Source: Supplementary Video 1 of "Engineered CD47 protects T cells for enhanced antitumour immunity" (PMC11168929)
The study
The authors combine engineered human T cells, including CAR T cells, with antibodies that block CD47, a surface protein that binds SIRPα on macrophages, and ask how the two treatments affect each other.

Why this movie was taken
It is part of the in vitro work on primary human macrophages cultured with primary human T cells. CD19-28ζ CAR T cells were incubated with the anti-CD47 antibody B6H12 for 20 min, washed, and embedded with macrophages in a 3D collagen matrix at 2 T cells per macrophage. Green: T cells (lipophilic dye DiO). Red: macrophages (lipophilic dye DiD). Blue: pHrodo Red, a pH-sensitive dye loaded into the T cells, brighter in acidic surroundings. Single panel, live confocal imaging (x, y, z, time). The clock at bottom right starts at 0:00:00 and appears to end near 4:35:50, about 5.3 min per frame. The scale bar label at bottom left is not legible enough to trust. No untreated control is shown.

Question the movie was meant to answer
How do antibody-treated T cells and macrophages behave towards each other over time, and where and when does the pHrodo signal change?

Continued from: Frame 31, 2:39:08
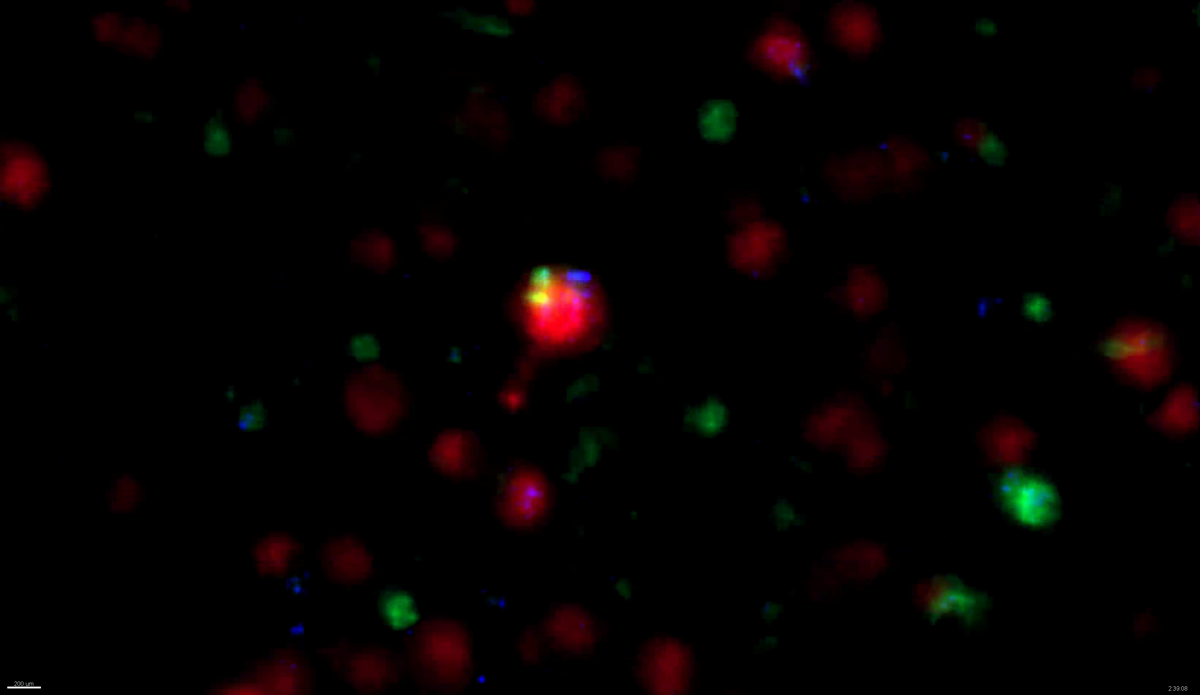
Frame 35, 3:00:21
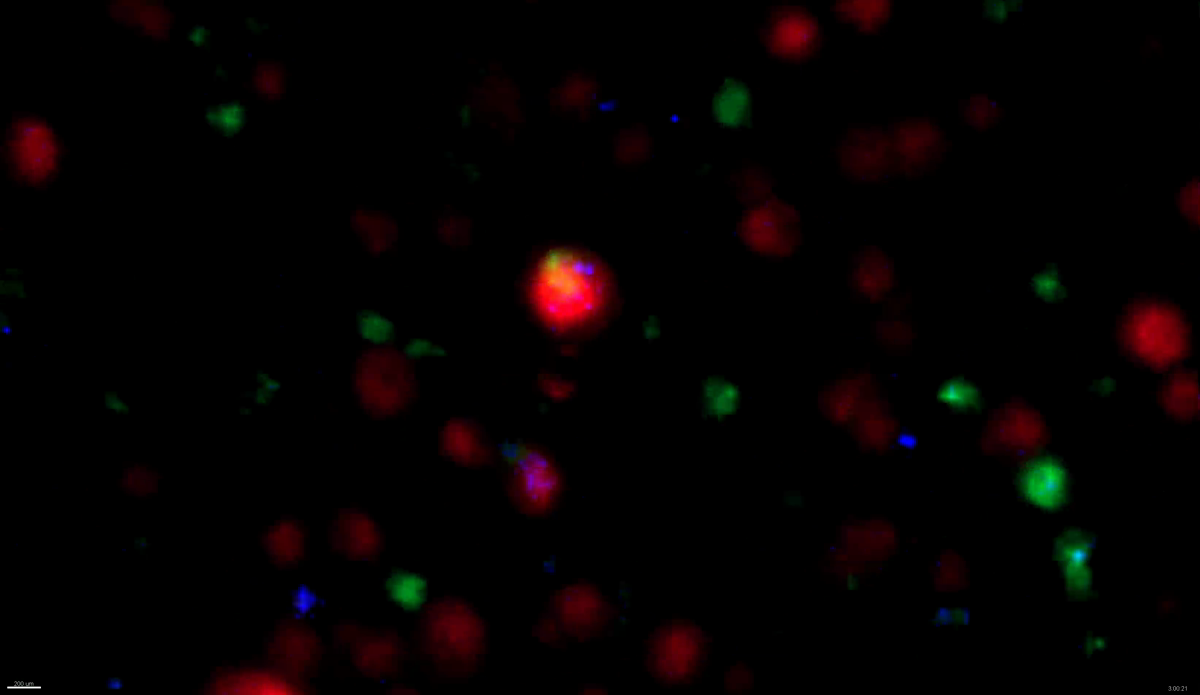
The central macrophage now seems to have most of its T cell material inside and to be dispersing it, the best evidence of uptake so far. Over 21 minutes the two DiO-rich lobes move wholly within its rounded outline, merge and dim, leaving diffuse DiO overlapping DiD across its upper half. The macrophage's DiO falls by over a third, against about a tenth in the large free T cell, so bleaching alone does not explain the loss. The compact pHrodo spot loosens and puncta spread deeper, but total pHrodo also falls by about a quarter. T cell membrane is probably being broken up and dispersed; a matching wave of acidification is not visible, and rotation of the cargo in depth could dim both labels. The trailing process thins until its bead looks separate, so its tip has perhaps been left behind in the collagen.

In the macrophage below, pHrodo spreads again, and a small DiO- and pHrodo-positive body appears at its edge at the end, possibly a fragment being captured.

The DiO band over the macrophage farther right vanishes within one frame, indicating passing contact or overlap. The large T cell stays round and unengulfed beside its macrophage while mobile T cells pass nearby, so blocked CD47 still does not make prolonged contact sufficient.

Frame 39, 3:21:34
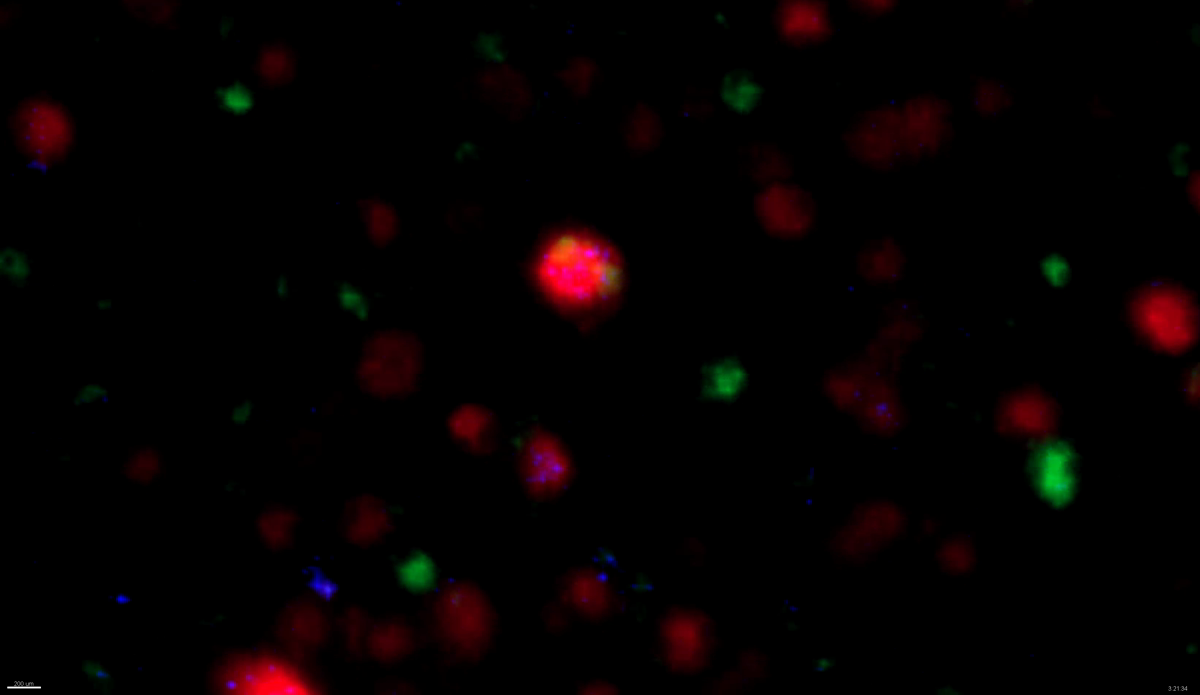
The central macrophage keeps its T cell material inside while carrying it around in separate pieces, which strengthens the case for uptake. The diffuse DiO resolves into one patch staying near the upper rim and another that appears deeper in the cell, then near the right margin. pHrodo puncta scatter between them, mostly apart from the DiO. This probably reflects phagosome transport along microtubules with uneven acidification, though cell rotation could also move the patches. The detached-looking bead returns to the macrophage's base within about five minutes and shrinks to a nub, so my suggestion that it was left in the collagen was probably wrong; a thin tether likely pulled it back.

The small body on the macrophage below dwindles without a lasting pHrodo gain inside, leaving its capture uncertain. Farther right, a compact pHrodo body beside clustered macrophages disperses, and puncta then overlap one of them, possibly debris uptake. The large T cell elongates beside its macrophage but remains outside.

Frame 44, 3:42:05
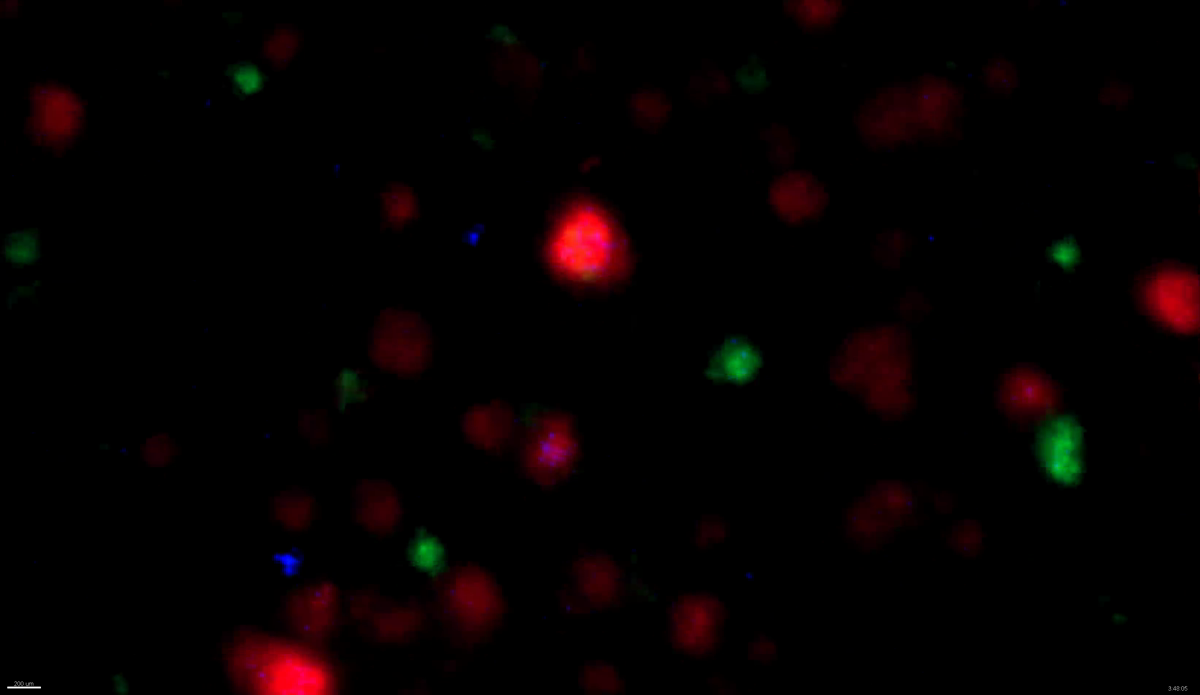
The central macrophage now seems to be processing its T cell material rather than just carrying it. Over about 27 minutes (frame clock 3:48:05) the two DiO patches fade, partly return as one elongated band through the cell's middle, then fade again into weak, diffuse DiO with a faint patch near the lower rim. DiO ends at about half its starting level while the large free T cell loses only about a tenth, and no intact T cell re-emerges. The return shows that movement in depth adds to the changes. pHrodo puncta also become smaller and less distinct, with about a quarter of the signal lost, so this fits dispersal and dilution of T cell membrane better than growing acidification. The macrophage also reorients: its basal nub disappears and its opposite side tapers, probably a new protrusion, with a small DiD-positive fragment just beyond it.

The macrophage beside the large T cell gains pHrodo puncta that recur and end as a central spot while the T cell stays whole, so nibbling or debris uptake is possible. The clustered macrophages lose their puncta within about ten minutes, weakening my suggestion of debris uptake there. At lower left, a macrophage touches the pHrodo cluster repeatedly, but most of the cluster ends up outside it. A large, DiD-bright macrophage moving in from the lower edge carries pHrodo puncta without DiO, acidic cargo of unseen origin.

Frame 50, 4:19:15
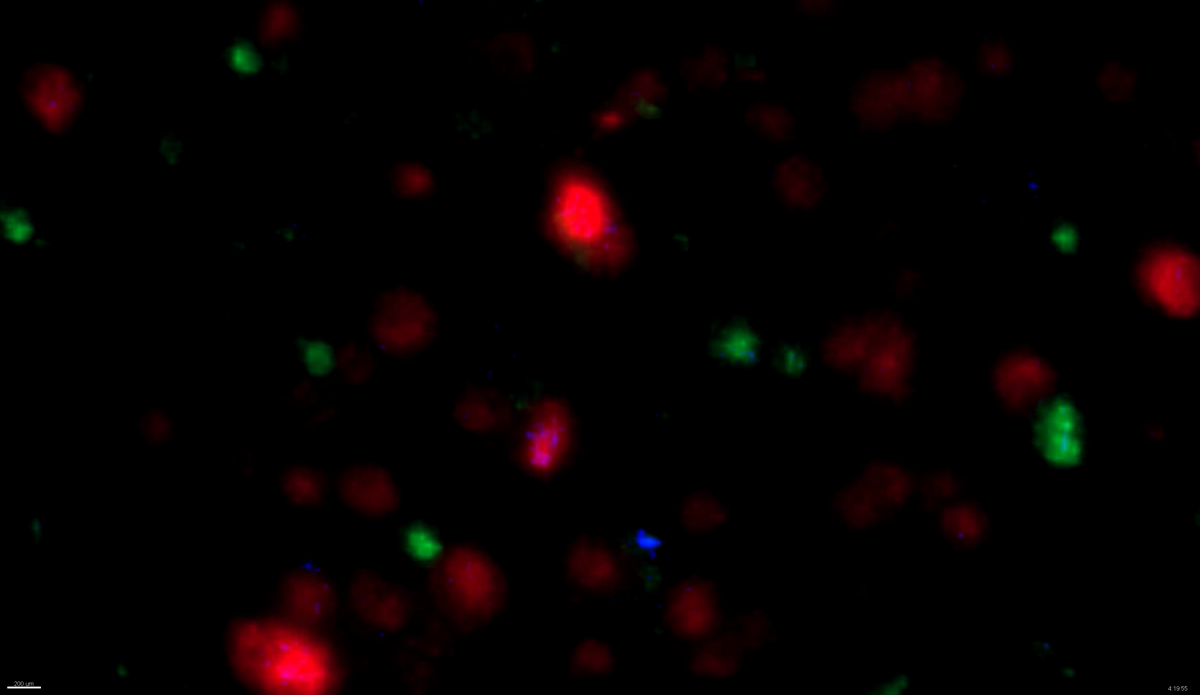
The central macrophage appears to be in late digestion: over about 32 minutes its T cell's DiO reappears briefly as a patch midway, then falls to about a third of its starting level, leaving a faint trace near the lower rim, and no T cell emerges. The large free T cell's DiO does not fall, so bleaching cannot explain the loss. This fits breakdown and dilution of T cell membrane, although the brief return shows that cargo movement in depth still affects the signal. The cell also separates into a DiD-bright body and a dimmer lobe. pHrodo puncta collect in and beside that lobe, then thin out, so acidic compartments are probably sorted there, unless a second cell lies behind.

The macrophage below elongates as pHrodo spreads from a central spot through its lower half and stays prominent. No new T cell visibly enters and its DiD brightens too, so this is probably older cargo redistributing and partly a shift in depth.

A free T cell gains a pHrodo spot without touching a macrophage, so its own lysosomes, stress or attached debris can produce signal. The large T cell remains outside, and its neighbour's pHrodo spot is lost, weakening my nibbling suggestion. The DiD fragment, at first just beyond the central macrophage's tapered side, ends against another macrophage, and faint DiD lies between the two, so it could be a process of either or shed membrane. That second macrophage is also briefly overlapped by DiO- and pHrodo-positive T cell material.

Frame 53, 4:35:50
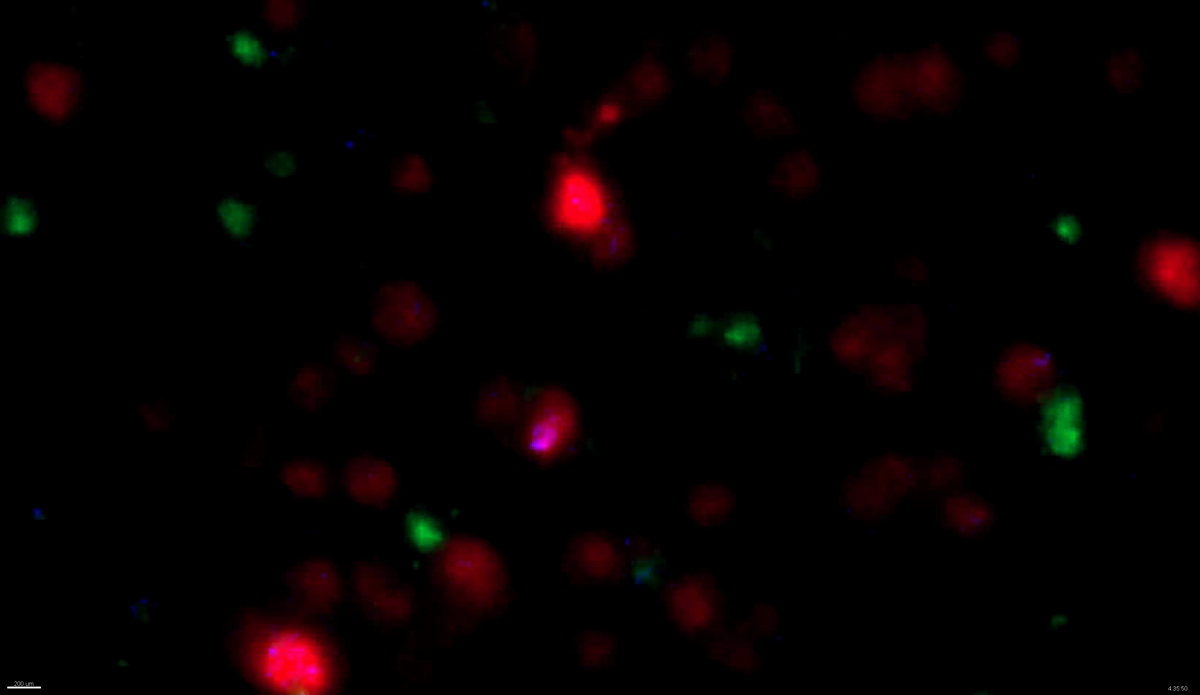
The central macrophage appears to have nearly finished dispersing its T cell. The faint DiO at its lower rim persists for about ten minutes, then drops below detection, and no T cell re-emerges. Its dim lobe narrows and keeps a few pHrodo puncta, consistent with residual acidic compartments or a second cell. DiD-positive beads now bridge it to the neighbouring macrophage, probably a process of one or the other, or membrane passing between them.

In the macrophage below, pHrodo gathers into a compact patch without visible T cell entry, again suggesting clustering of older acidic cargo. The large macrophage at the lower edge also shows more pHrodo puncta at the end, again without a visible swallowed T cell. The free T cell's pHrodo spot moves to its outside and disappears, favouring attached debris over its own lysosomes. The large T cell remains whole; its neighbour regains pHrodo at the far edge, so the source is unclear.

Overall, one prolonged, reversible capture probably ends in uptake while many contacts do not. Without an untreated control, CD47 blockade's contribution cannot be judged.

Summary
Macrophages test T cells by contact, and engulfment depends on a balance between pro-uptake signals and CD47–SIRPα inhibition, which B6H12 blocks here. Actin-driven cups should then internalise the T cell and acidic phagolysosomes break it down. One central macrophage dominates the movie. It touches a compact T cell at 0:00:00, and by 0:10:37 pHrodo over that cell has brightened, partly because a neighbouring pHrodo cluster closes up against it. The macrophage pulls the T cell into a notch by 0:53:03 and appears to enclose it around 1:09, but the cell protrudes again by 1:46:05. From 2:02:00 the macrophage draws it back, and by 2:17:55 the T cell's DiO is split into lobes, with pHrodo puncta beside them. DiO becomes diffuse by 3:00:21, forms separate patches by 3:21:34 and is undetectable by 4:35:50, while a few pHrodo puncta remain. The large free T cell loses only about a third of its DiO over the movie, so bleaching does not explain the loss. This probably represents slow uptake and digestion. Elsewhere most contacts are brief or end without visible uptake. DiO-positive T cells in view roughly halve by 4:35:50, and a single last image clocked 15:54:47 shows macrophages but almost none. Its cells cannot be matched to earlier ones, so uptake, death, departure and dye loss cannot be separated.

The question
The movie answers partly. It shows one prolonged, reversible capture that probably ends in engulfment: attachment at 0:00:00 and 0:53:03, fragmentation at 2:17:55, DiO within the macrophage at 3:21:34, and no intact T cell there at 4:35:50. pHrodo first strengthens over the attached T cell, then appears as puncta at the macrophage's rim and deeper inside. Uptake brings no lasting rise: pHrodo in and around this macrophage peaks within the first hour and ends at about a quarter of that peak, some of which may be fading. pHrodo also occurs in free debris and in macrophages from the start, so it marks acidic material, not uptake by itself. Phagosome closure is never resolved. With one convincing event and no untreated control, the movie cannot show that CD47 blockade caused or increased engulfment.

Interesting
1. The central macrophage appears to enclose its T cell, loses that enclosure within about five minutes, then draws the cell in again. Cup closure may be a reversible contest; in other macrophages, squeezed soft targets are sometimes suddenly released (PMC8585483). I am sure the T cell came back out, less sure it had been in a cup, since lying over or under the macrophage would look alike. Imaging F-actin and a membrane-impermeant probe of exposed T cell surface in 3D, with and without blockade, would test closure.

2. DiO and pHrodo separate from 2:02:00 and stay largely apart to 3:21:34, suggesting piecemeal uptake or uneven phagosome maturation. The separation is clear, but adhering debris or dye transfer could contribute. LAMP1 labelling, a genetically encoded T cell reporter and bafilomycin would help distinguish these.

3. The large T cell remains beside its macrophage for hours, whole at 4:35:50. It may lack eat-me signals or adequate antibody coverage, or the macrophage may be poorly phagocytic. Prolonged proximity is clear; the cause is a guess. Measuring bound B6H12, residual CD47 and exposed calreticulin or phosphatidylserine per cell, and comparing Fc-silent antibody, would test it.

